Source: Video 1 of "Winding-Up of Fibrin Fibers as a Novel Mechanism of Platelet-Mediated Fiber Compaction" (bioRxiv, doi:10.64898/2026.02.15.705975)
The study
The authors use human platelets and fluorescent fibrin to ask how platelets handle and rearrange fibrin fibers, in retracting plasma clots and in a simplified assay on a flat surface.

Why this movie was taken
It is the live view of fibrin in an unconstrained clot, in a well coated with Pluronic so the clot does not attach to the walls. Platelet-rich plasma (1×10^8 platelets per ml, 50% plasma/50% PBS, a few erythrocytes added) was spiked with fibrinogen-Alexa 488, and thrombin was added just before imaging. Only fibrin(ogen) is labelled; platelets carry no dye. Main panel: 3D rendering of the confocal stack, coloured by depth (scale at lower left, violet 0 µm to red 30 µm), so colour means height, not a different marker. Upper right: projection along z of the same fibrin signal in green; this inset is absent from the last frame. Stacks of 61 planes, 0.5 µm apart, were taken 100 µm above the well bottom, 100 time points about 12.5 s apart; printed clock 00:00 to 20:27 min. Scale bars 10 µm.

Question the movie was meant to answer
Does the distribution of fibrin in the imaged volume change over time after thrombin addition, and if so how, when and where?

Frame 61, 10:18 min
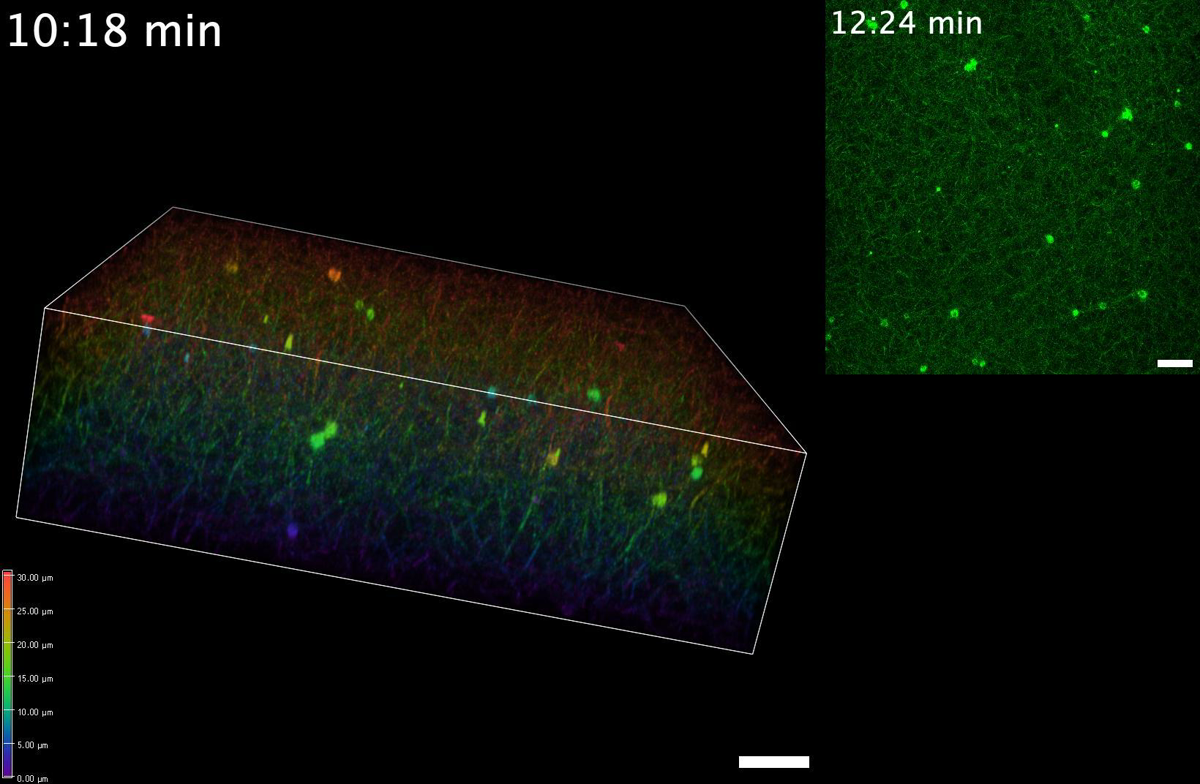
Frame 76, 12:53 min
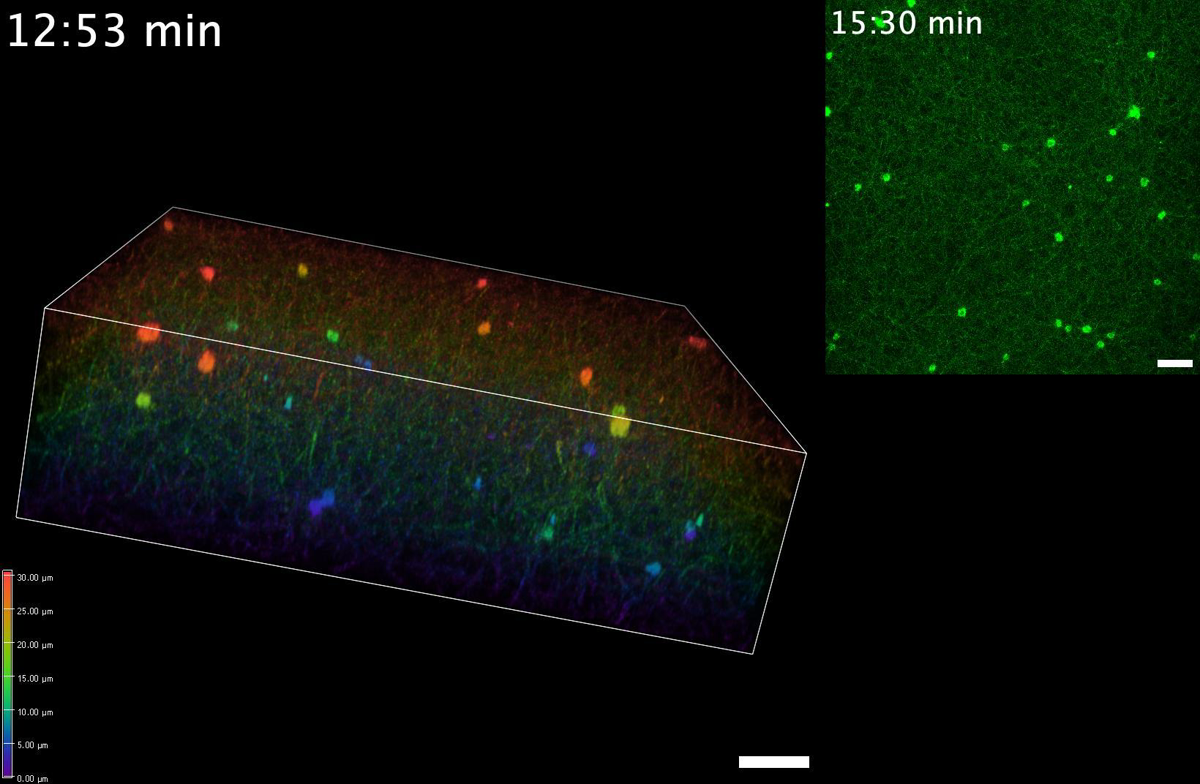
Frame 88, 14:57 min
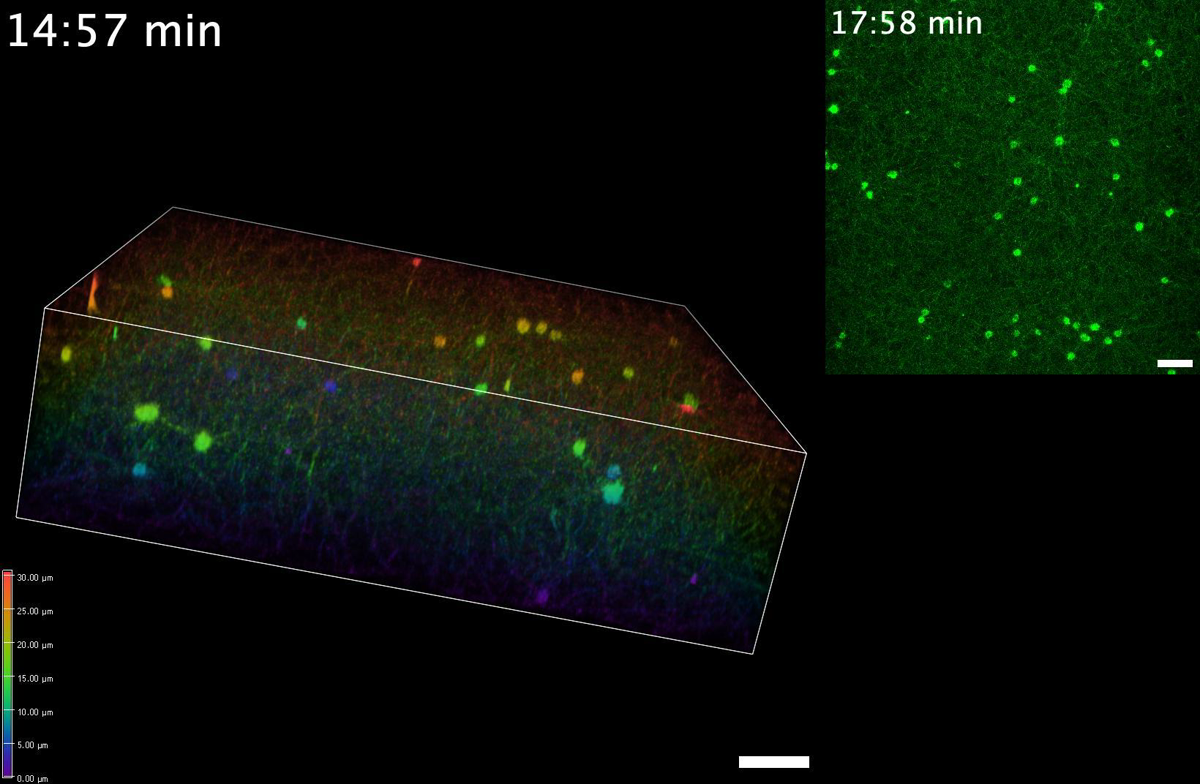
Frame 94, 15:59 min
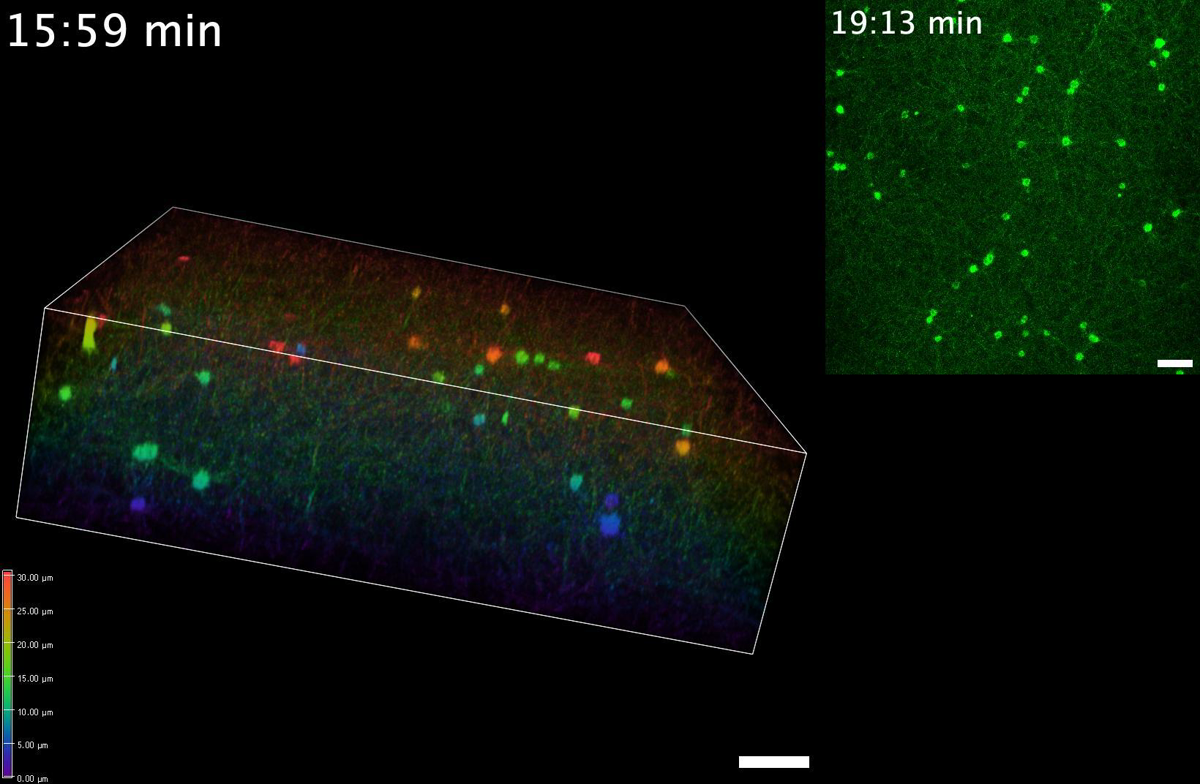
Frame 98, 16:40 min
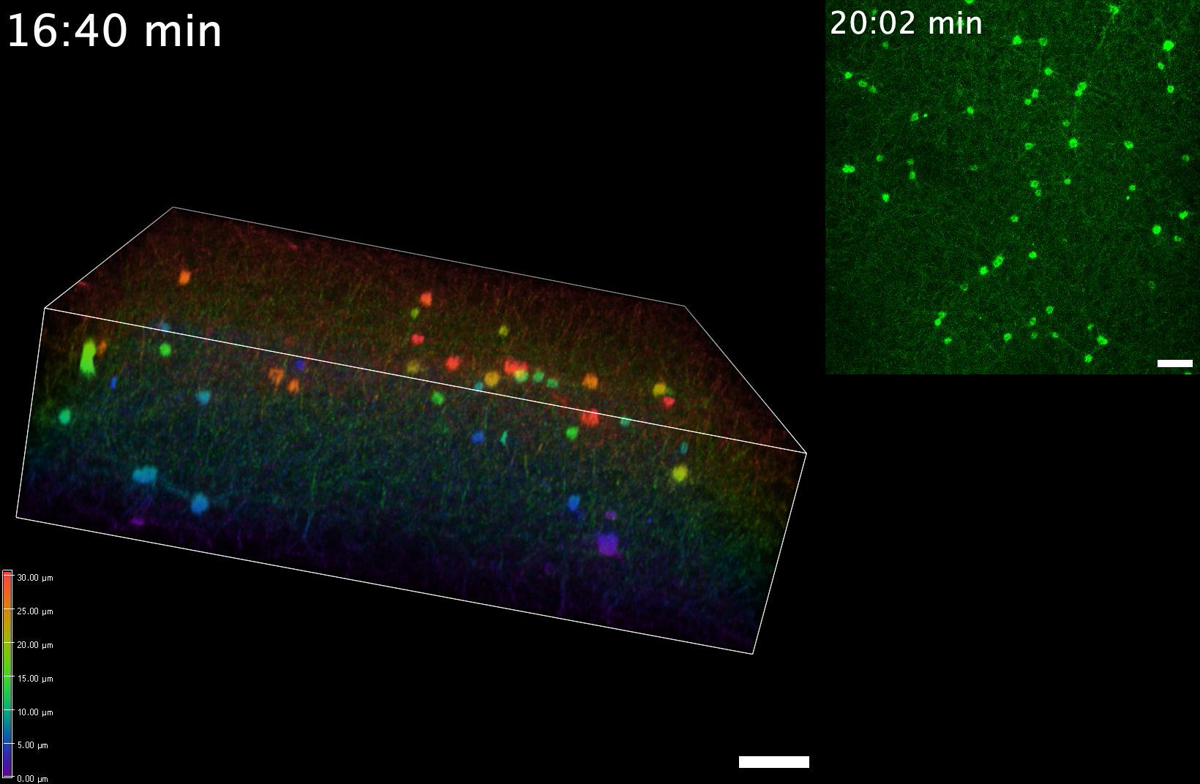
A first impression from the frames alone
Supposedly unconstrained clot shortens almost only vertically. Gaps between heights close by about 5-7% per minute, while sideways spacings change by about 1% or less. A freely floating clot with randomly placed pulling platelets should shrink in all directions. The anisotropy suggests that lateral shortening is resisted (residual side-wall adhesion, floor friction), that fluid escapes faster along the short dimension of the clot, or that gravity contributes. This matters for calling the clot unconstrained.

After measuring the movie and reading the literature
Blood clot called unconstrained shrinks only in height
In one filmed region near the bottom of one clot meant to be free of its container, bright fibrin spots drew together vertically by several percent per minute while their sideways spacing hardly changed, so this part of the clot was probably being held sideways by something that was not filmed.

What is missing comes first. The cause cannot be tested with this movie: no image of the floor or clot outline, no second clot, no clot without active platelets.

A contracting plasma clot is a gel full of pulling platelets. Floating freely, it should shorten in every direction. The reader saw heights close up while sideways spacings barely changed. In the one clot available that is correct, and stronger than stated.

I tracked 90 fibrin-bright sites and gave 75 a height from the 3D panel, by colour and by position in the box. Inset and main panel were paired by time point because the main panel contains duplicated frames. From 10 to 15 min vertical gaps close at 5.5 %/min (99% of 84 pairs), and later at 6.7 (essentially all of 329 pairs). Sideways gaps at matched height change by about 0.1 %/min or less. Before 10 min the vertical rate is about 3 %/min but poorly resolved. The late rate runs from 5 to 10 %/min with height method and trimming; the anisotropy remains. An artificial 2 %/min lateral shrinkage is recovered in 9 of 9 windows.

The clot also descends, faster higher up, and in the upper part of the view the plain mesh moves with the spots. A layer held laterally and compacting towards a surface below would do this. Extrapolating vertical speed gives a motionless plane 89 µm down using all heights, near the stated floor at 100 µm. But trimmed fits give 74-76 µm, colour-weighted ones as little as 41, and the late sideways shear is about twice what a non-slipping floor at 100 µm predicts, while early shear is undetectable. So some lateral restraint is likely (0.8); the floor as its site is only a reasonable guess (0.45). Walls or meniscus would serve as well. Gravity appears too weak by rough estimate, and drainage from a free lower surface predicts the opposite motion if z = 0 is nearest the floor. One measurement does not help: projected background fibrin hardly brightens.

The authors call the assay unconstrained and coated the well against attachment; the passages read do not discuss direction of contraction. Their photographs of such clots, in other vessels, show some with a flared foot on the floor and others at the meniscus.

Anchored collagen gels lose height until released, and the nearest clot study saw edges move inwards on detergent-treated glass. What is left as new is a separate measure of vertical and lateral strain in one nominally free clot. Its use is cautionary. Imaging down to the glass and following the clot edge would decide.

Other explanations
(1) Rendering or colour artefact. Against: two height readouts agree to 0.46 µm and injected lateral strain is recovered. 0.03.

(2) Stage or focus drift. Rigid drift changes no spacing, and the mesh is nearly still at 1.4 min and then speeds up. It could still shift the extrapolated plane. As cause of the strain 0.03.

(3) Refractive or z-step error. A constant scale cancels in a percent rate; a depth-dependent one within 30 µm was not tested. 0.03.

(4) Restraint by side walls or the meniscus, not the floor. Equally gives near-zero local lateral strain; Fig. 1A shows many clots at the meniscus, in different vessels and plasma dilution. 0.35, not separable here; may act together with the floor.

(5) Anisotropic drainage. A free lower surface should be drawn up towards the bulk; instead material descends and is slowest lowest down. This relies on z = 0 being the side nearest the floor, which was not shown directly. Drainage through the top may contribute. 0.1.

(6) Gravity. Rough estimate from known densities, not measured: under 1 Pa over about 5 mm, against a modulus of tens to hundreds of Pa. 0.03 as main cause.

(7) Field at the still centre of a laterally shrinking clot. Zero velocity there would not give zero strain; the injected-shrinkage control shows it would be seen.

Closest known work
PMC5668372 (Kim 2017; opened). Nearest. Confocal 3D tracking of platelets in a contracting plasma clot on detergent-treated glass, said to allow vertical and horizontal contraction. Edge moves inward; speed rises from centre to edge. Same: platelets as displacement markers in a nominally unattached clot. Left as new: lateral versus vertical strain measured separately, and lateral near zero. I read passages, not its supplementary table or note.

PMC10449797 (2023; opened). Same assay, displacement field and model; no strain anisotropy in the passages read.

PMC7998474 (2021, overlapping authors; opened). Attachment sites create asymmetric forces and redistribute platelets and fibrin; holders deliberate, no live strain in the passages read.

PMC6650198 (2019; opened). Anchored fibroblast-collagen gels lose height while attached, and area on release. Same mechanical behaviour; other cells, gel and time scale.

PMC10525596 and PMC8394358 were seen in search only, not opened.

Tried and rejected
First colour-to-height lookup failed (all heights read 30 µm; checks discarded), corrected in a check. Fibre-orientation trend rejected: region contains static box edges at the same angle. Lower-region mesh correlation reads near-zero motion because it locks to the box edge, so mesh motion is supported only in the upper region. Colour-weighted heights with tight trimming give faster strain and a shallower plane; position-based height is preferred because colour departs from it by up to 0.3 µm in a depth-dependent way, but both are reported. Before about 4 min there are too few tracks for a tensor.

